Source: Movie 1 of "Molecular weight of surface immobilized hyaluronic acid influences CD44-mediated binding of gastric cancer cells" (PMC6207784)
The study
The authors coat tissue culture polystyrene with a layer of poly-L-lysine and then a crosslinked layer of hyaluronic acid (HA) of one of three molecular weights (6.4, 752 or 1500 kDa). They test how two human gastric cancer cell lines, AGS and MKN45, behave on these surfaces, and what part the HA receptor CD44 plays. Uncoated and poly-L-lysine-only surfaces are controls.

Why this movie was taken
It is one of ten movies, one per cell line and surface, from the live single-cell motility assay. This one shows AGS cells on the 6.4 kDa HA surface. It is a single greyscale transmitted-light panel with no fluorescent marker described. Cells were filmed on an inverted microscope (40X) at 37 °C and 5% CO2; the methods state one image per minute for 60 min, and displacement was measured by tracking. The file has about 122 distinct frames, so the real frame interval is unsure. No clock or scale bar is visible in the first or last frame. The time between seeding and filming is not stated.

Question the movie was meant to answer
How, if at all, do individual AGS cells move on this surface during the recording?

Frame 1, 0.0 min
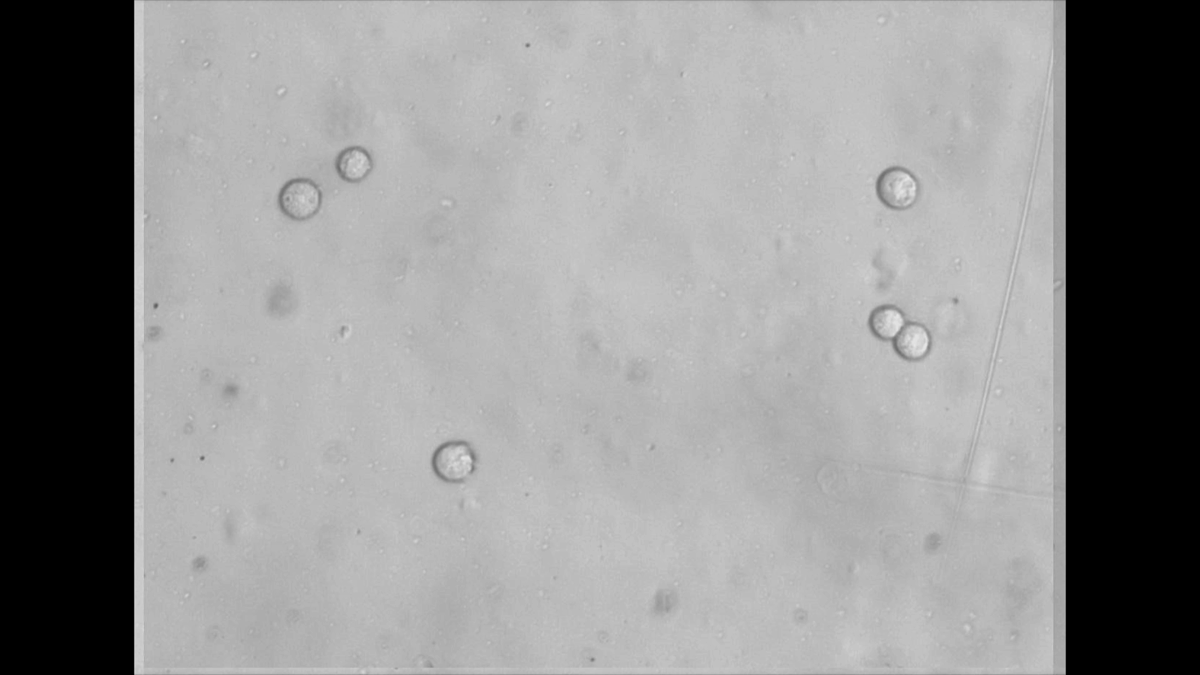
AGS cells, an epithelial line from a human gastric adenocarcinoma, are resting on hyaluronic acid (HA) as rounded, unspread cells. On ordinary culture plastic, such cells eventually grip adsorbed serum proteins through integrins, flatten, and crawl by coupling actin-driven protrusion to those adhesions. That takes time: in the matching recordings on uncoated plastic and on poly-L-lysine, AGS cells are also still round after an hour. Here a hydrated, negatively charged HA layer covers the poly-L-lysine and probably offers integrins little to hold. CD44, which binds HA and links to cortical actin through ERM proteins and ankyrin, is the candidate specific contact. Single CD44–HA bonds have low affinity but resist pulling well (PMC5040960), so grip should depend on how many form; short 6.4 kDa chains may engage fewer receptors each than long ones. The experiment asks whether that contact lets cells move, or merely tethers them.

The six clear cells have smooth, nearly circular outlines with no lamellipodium or tail, so cortical tension seems to dominate over spreading. Two cells touch, perhaps as daughters of a recent division or after a chance meeting; another two lie close but separate. The lower single cell has a small irregularity at its margin, which could be a bleb or attached debris. Roundness alone cannot separate weak adhesion from recent seeding, and one frame cannot show whether any cell is anchored or moving.

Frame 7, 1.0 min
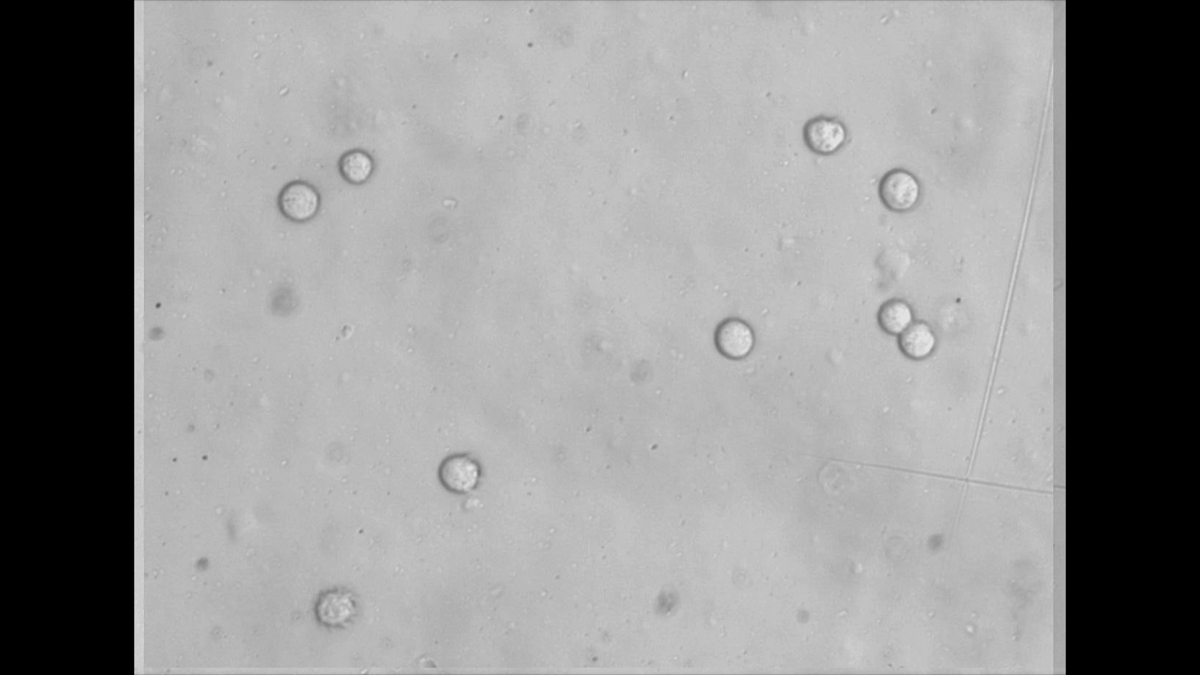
Cells are still arriving on the HA layer: three that were absent at 0.2 min now sit in focus far from any resident, too far apart to be division products. They most likely settled from the medium or drifted in after weak contact, as crawling in from outside the field would be far too slow. This makes recent seeding a stronger explanation for the roundness, though an unnoticed gap in the recording is possible.

Residents differ in how firmly they are held. Relative to fixed surface marks, the lower single cell shifts about a third of its diameter without a leading edge or tail, so passive drift or rolling on a few short-lived CD44–HA bonds is more likely than crawling. The touching pair stays joined while one partner pivots slightly around the other, suggesting that they hold each other at least as well as the surface. Other residents hardly move. The newcomer nearest the lower cell has a spiky, knobbly margin, perhaps blebs or membrane projections; early probing and cell stress are both possible.

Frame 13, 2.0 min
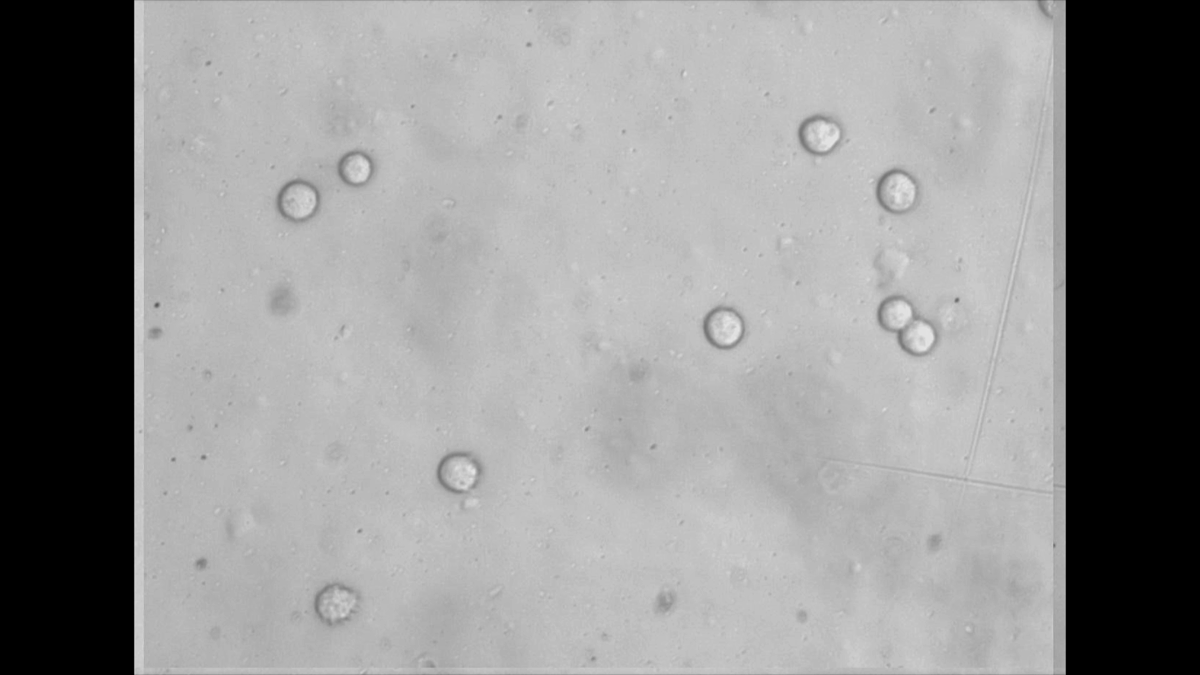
The HA layer seems to hold each AGS cell differently, and the hold on a given cell changes with time. The isolated cell nearest the touching pair now moves about a third of its diameter relative to fixed surface marks, while the lower single cell, which shifted earlier, stays almost still. The mover remains round, with no visible protrusion or tail. If it is about 15 µm wide, it covered roughly 5 µm in about a minute, fast for epithelial crawling, so drift or rolling after a few weak bonds release is more likely.

The pair shifts slightly as a unit, so cell–cell contact persists. The cell at the top of the right-hand group moves slightly, and its internal granules change pattern, perhaps because it rolls. These directions differ, arguing against uniform flow or stage drift, though local convection remains possible. The spiky cell's projections look somewhat shorter, which could be retraction or a focus change. Another cell now appears at the field's edge.

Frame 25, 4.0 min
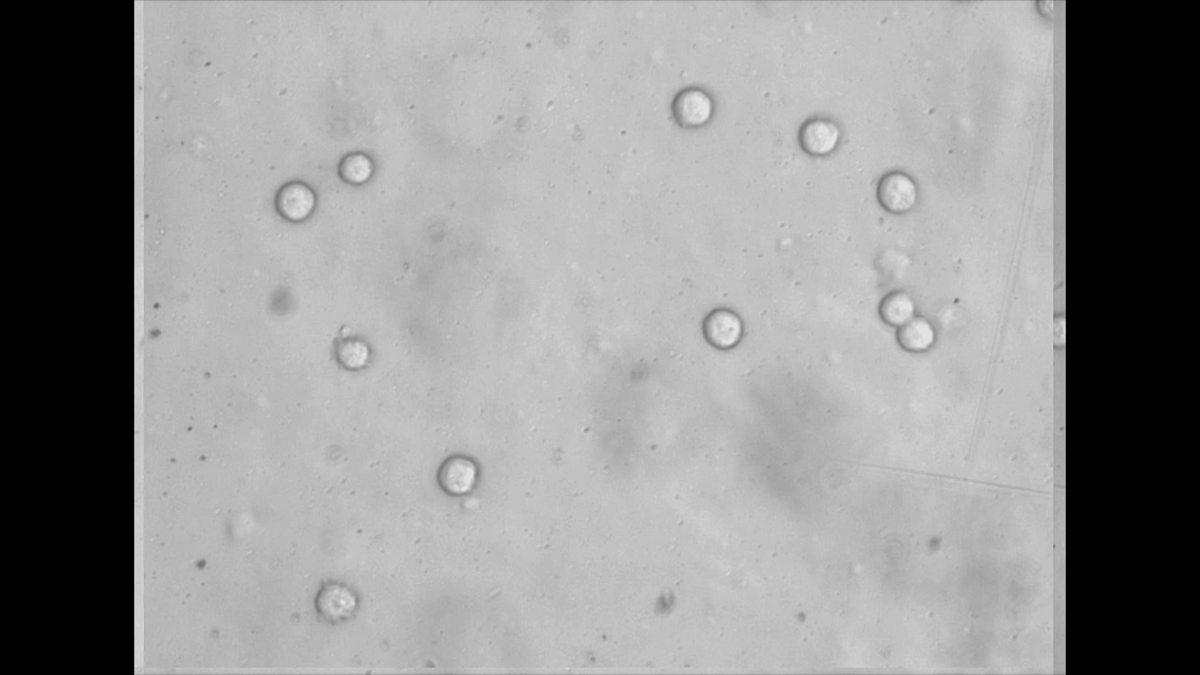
AGS cells are still sedimenting onto the HA layer, and one is caught doing so. At 3.0 min it is a blurred body above the focal plane beneath the separated left-hand pair; by 4.0 min it is sharp and more than two cell diameters farther along. A second cell, already near focus at the upper edge, travels about as far in the same direction. At an assumed 15 µm diameter, both cover over 30 µm in about a minute, far too fast for crawling, so a current in the medium probably carries them.

That qualifies my earlier argument against flow: a shared current exists, though the residents barely follow it. They may be tethered, by CD44–HA bonds or by less specific contact, or sheltered by slower fluid at the surface. The just-settled cell has come to rest against a small particle that was already fixed on the surface, which looks like a knob on its margin and may have helped stop it; a few fine projections roughen the rest of its edge. The touching pair stays joined and pivots slightly, while the spiky cell keeps its rough margin. No cell has begun to flatten or extend a lamellipodium.

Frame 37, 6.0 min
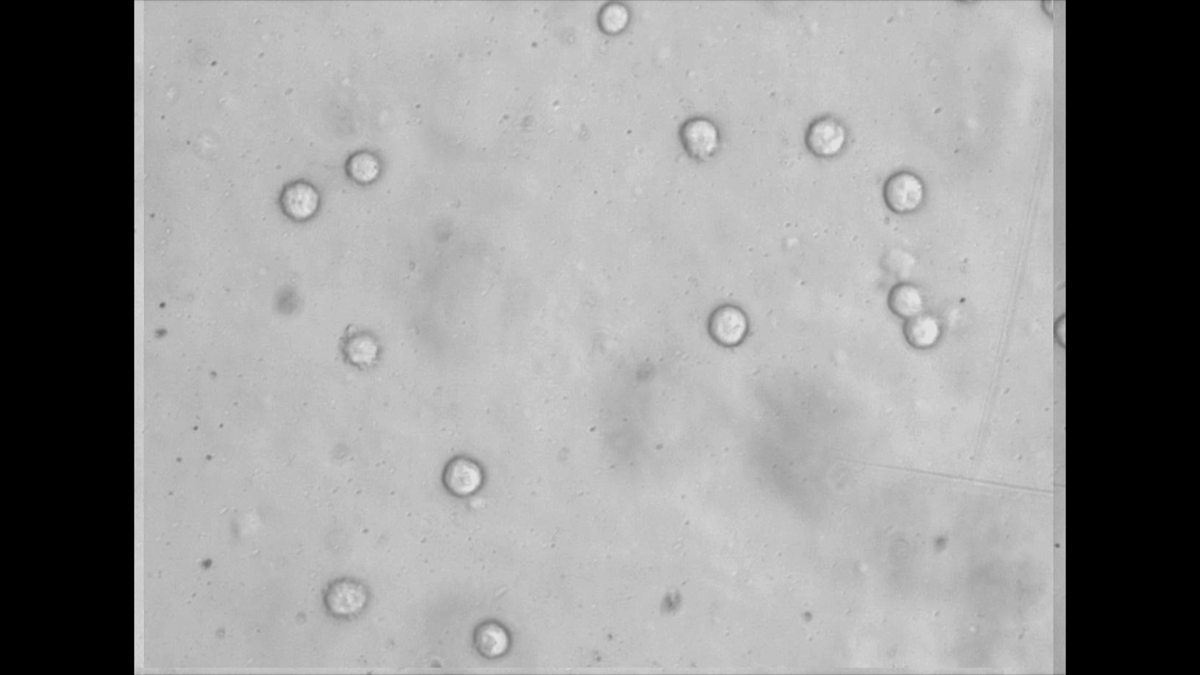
AGS cells seem to pass from drifting to held soon after they reach the surface. The cell that had been swept in at the upper edge moves only about 0.6 of a diameter by 5.0 min, then almost stops. Accumulating contacts probably brake it. They could be CD44–HA bonds, but AGS cells also slide and then stop on uncoated plastic, so HA is not required for such braking; a weakening current is also possible. Two more cells are in focus at opposite edges by 5.0 min; each then shifts only about a fifth of a diameter, in different directions.

Cell margins are becoming more active. The braked cell gains knobs on one side, its smooth neighbour a small projection, and the recently settled cell spikes around much of its edge. The older spiky cell instead looks smoother and more oval. These may be blebs or microvillus-like projections probing the surface; rotation or stress could also explain them. None becomes a lamellipodium or moves its cell.

The touching pair pivots further, its centres slightly farther apart, so their contact may be loosening. Most other residents stay put.

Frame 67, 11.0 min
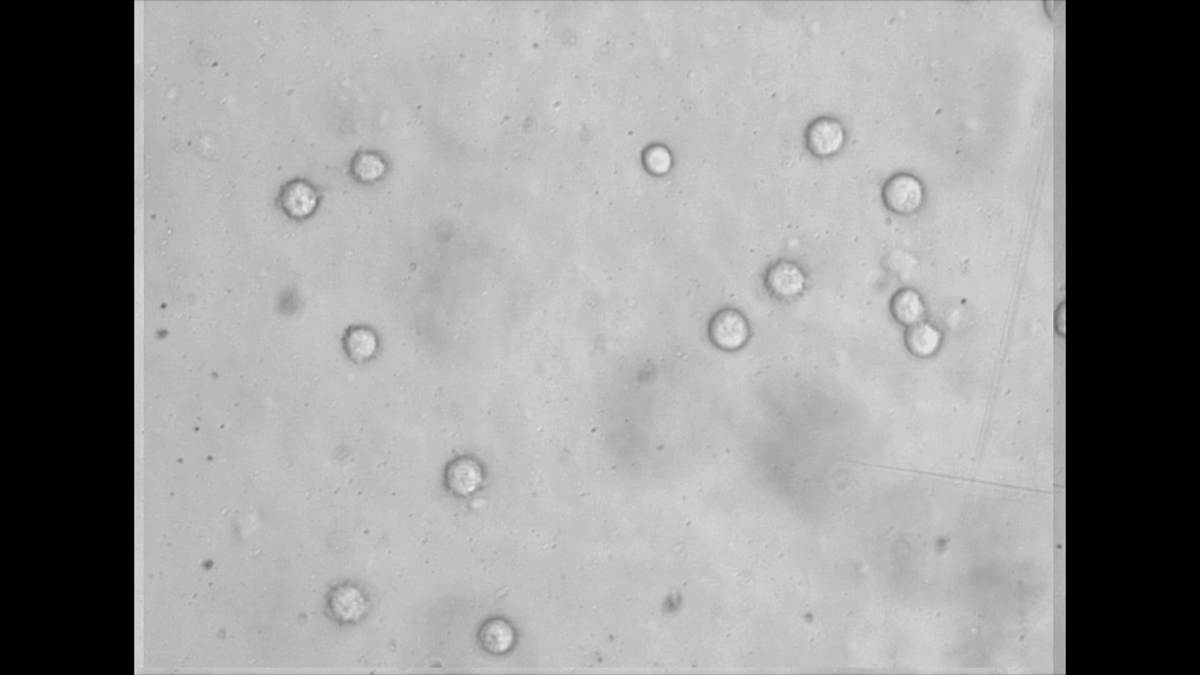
AGS cells that the surface had seemed to catch can come loose again. The braked knobbly cell and the cell at the upper edge both start moving in the minute after 6.0 min, and each then travels about three and a half diameters by 11.0 min in roughly the same direction, downward past the firmly held residents. They remain round, with no lamellipodium or tail, and cover up to about 0.9 and 1.4 diameters in a minute, so a current probably carries them. I therefore read the earlier braking as temporary, not as lasting capture.

They move unevenly. Both slow between 7 and 8 min, the knobbly cell more, but from 9 to 10 min the smaller cell makes only about a third of a diameter while the other makes 0.8. Part of the rhythm could be shared flow; contacts that form and break cell by cell, CD44–HA or otherwise, probably add the rest.

Margin projections seem reversible: the traveller becomes spiky all round, more neighbours roughen, and the older spiky cell roughens again while the one above it smooths. Spikes evidently do not guarantee anchorage. The touching pair rocks back and forth by about 20° but stays joined, weakening my suggestion of loosening contact.

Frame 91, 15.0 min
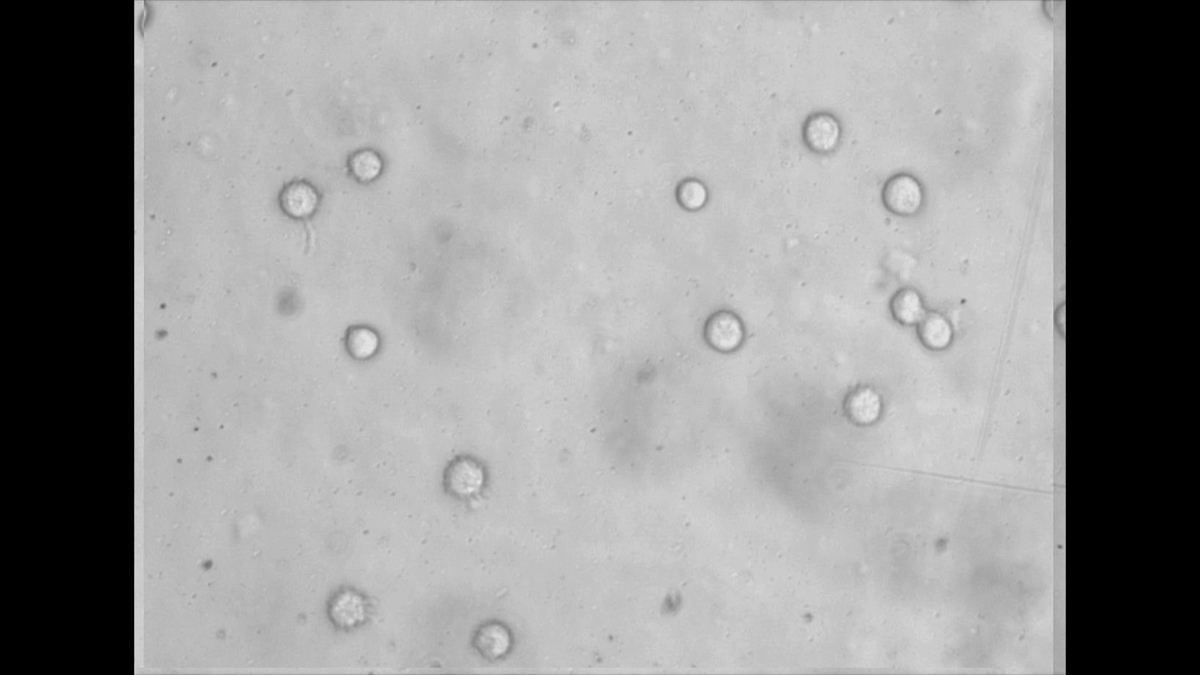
Each AGS cell still appears to be held or released on its own terms. The spiky traveller and the small smooth cell are both still sliding downstream at 11 min. The small cell slows and stops by 13.0 min after about 1.2 diameters, while the traveller goes on without a pause and covers about three by 15.0 min. One shared current should not stop only one of them, so some local contact probably holds the small cell. CD44–HA binding is a candidate, but this movie does not identify it.

The larger upper-left cell gains a thin strand within the minute before 13.0 min, about two-thirds of a diameter long. It first points obliquely and hangs straight downstream by 15.0 min. It may be a membrane tether or a long protrusion, or a caught fibre; its swing suggests a free far end, not traction, and the cell stays put.

In the touching pair, one partner pivots about 20° around its nearly stationary neighbour without separating. No cell spreads.

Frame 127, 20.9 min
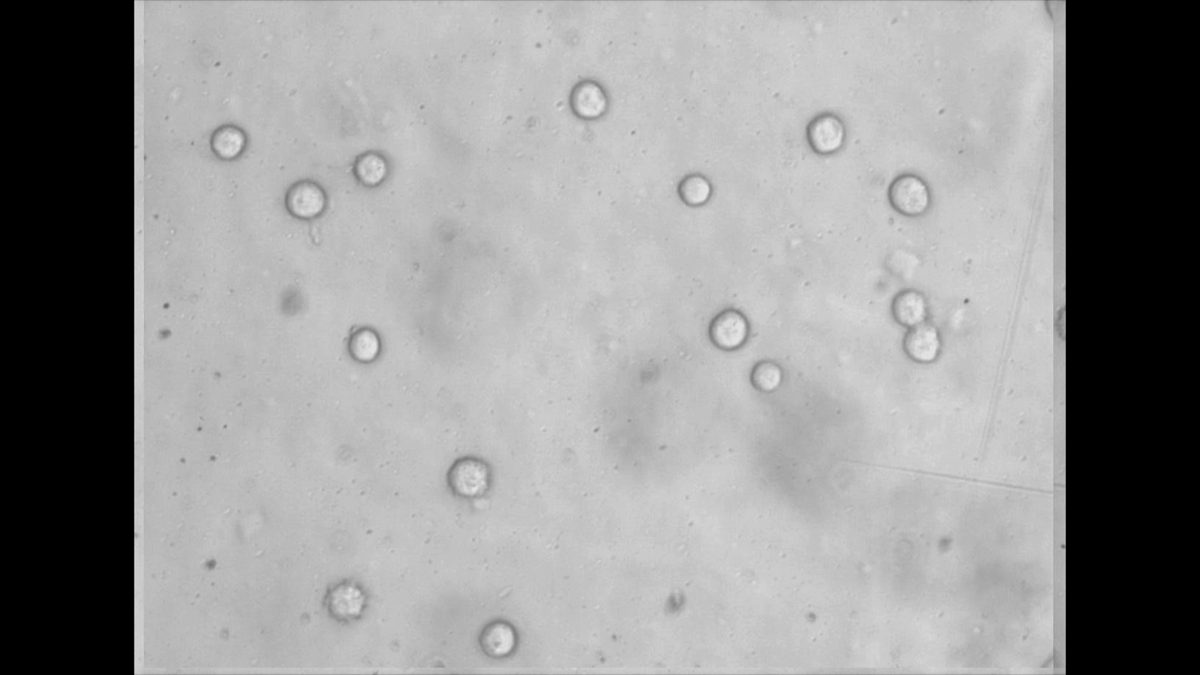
Two AGS cells now behave oppositely in the same stretch of HA. The spiky traveller never stops: it covers about five diameters in 5 min, crosses a surface scratch, blurs as it goes and leaves the field by 20.9 min. The blurring may mean it lifts slightly, making few contacts. A smaller cell, blurred above the surface at 18.0 min, travels about three diameters, comes into focus beside the large central cell, and then creeps less than half a diameter in 2 min. It was probably caught on landing, though what holds it is not shown.

Flow has not simply died, because two cells entering from the upper edge, both smooth and round, move about 1.7 diameters per minute in the traveller's direction, while the residents stay put.

In the touching pair, one partner swings another 25° or so without separating. The upper-left cell's strand shortens and its margin smooths, as do some other residents' margins, suggesting retraction, though focus may contribute. Still no cell spreads or crawls.

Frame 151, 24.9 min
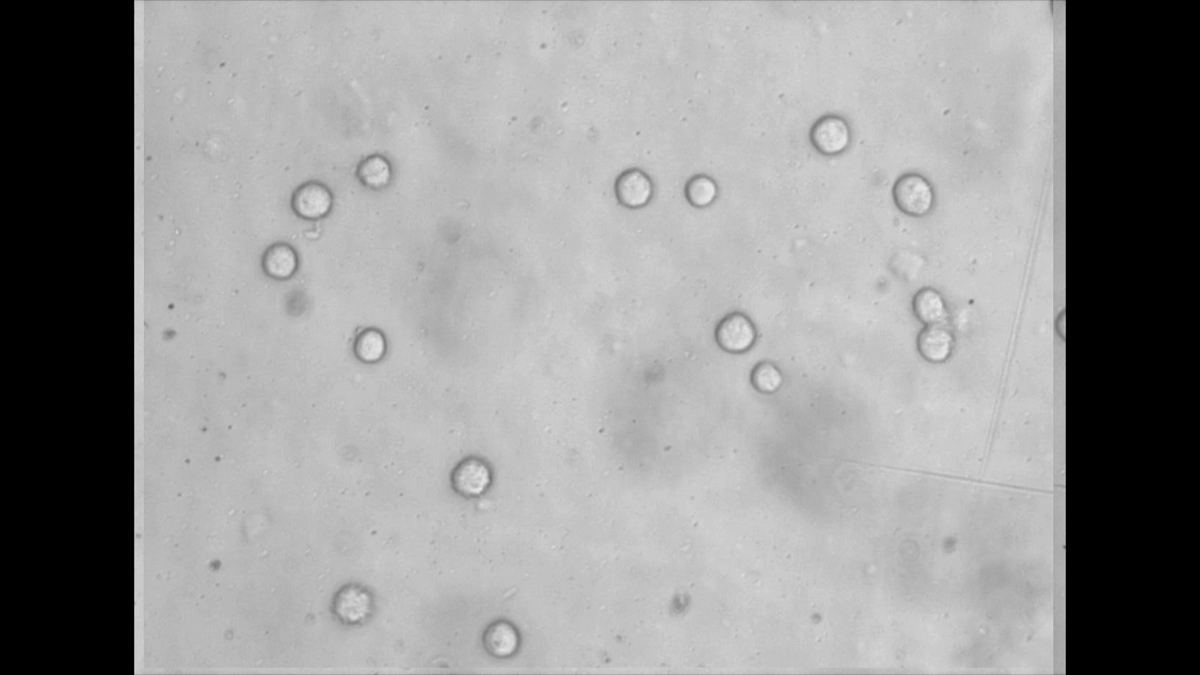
The two newly arrived AGS cells swap roles, which supports local, reversible holding at the surface rather than a simply changing current. After both slide downstream, the left one almost stops close to the larger strand-bearing cell at 22.3–22.9 min, while the central one continues by about two-thirds of a diameter. By 24.9 min the central cell has been almost still for about 2 min, a clear gap from its small neighbour, while the left one restarts, comes up against the larger cell and slips about a diameter past it. Adhesive contacts probably brake and release each cell separately, although disturbed flow around the larger cell could also contribute. They need not be CD44–HA bonds, as AGS cells on uncoated plastic also alternate between sliding and holding.

That close pass leaves no lasting junction. The touching pair, by contrast, stays joined while shifting roughly a third of a diameter sideways and pivoting slightly, so its contact with the surface can yield before its cell–cell contact does. The larger cell's strand stays short, and no cell spreads or forms a lamellipodium.

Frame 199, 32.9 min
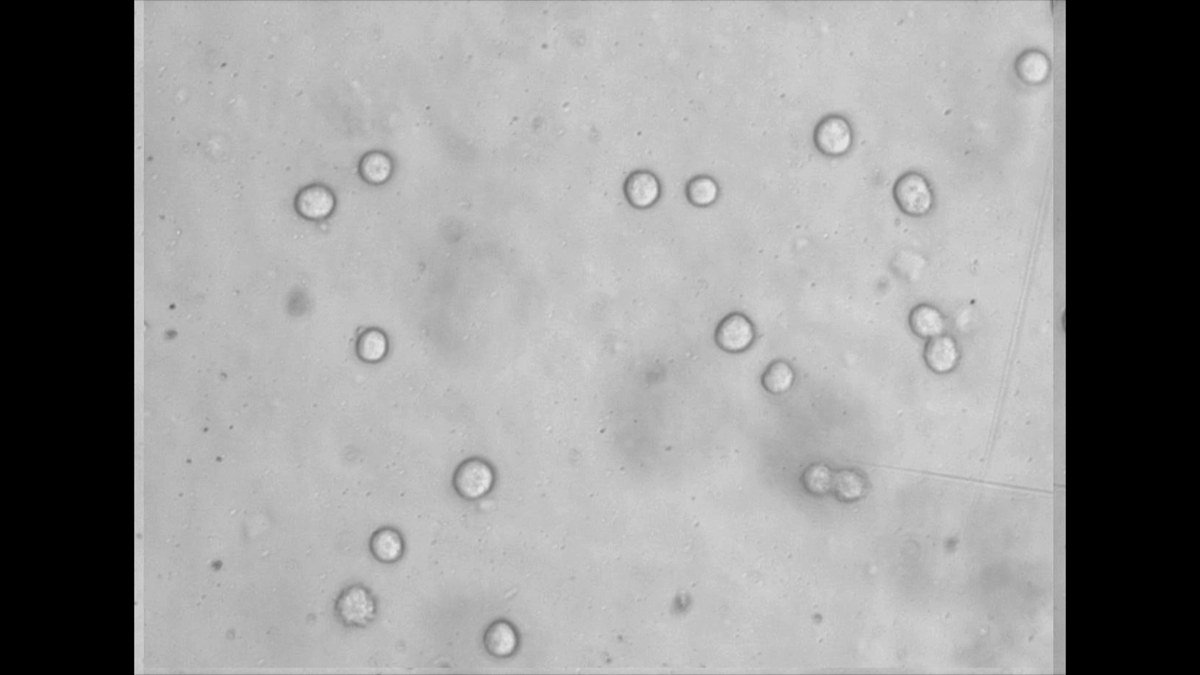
The AGS cell that slipped past the strand-bearing cell keeps alternating between release and hold, but shared flow now seems to set part of the rhythm. It travels about four diameters in 4 min, passing almost against a resident without joining it, slows sharply between 28.9 and 31.6 min, then moves on by just over two diameters. The newcomer at the upper right edge also barely moves from 30.2 to 31.6 min and then shifts over a diameter downstream. That common timing suggests a pulse in the current, so separate braking of each cell cannot explain everything. The slow phase also falls over a small surface mark, which may have snagged the cell.

A joined, slightly blurred doublet has appeared by 32.9 min, having probably settled from the medium already paired. Cell–cell adhesion can therefore apparently predate landing, perhaps through incomplete dissociation, and the same may hold for the resident pair. That pair shifts and pivots but stays joined. The strand has almost vanished, and no cell spreads or crawls.

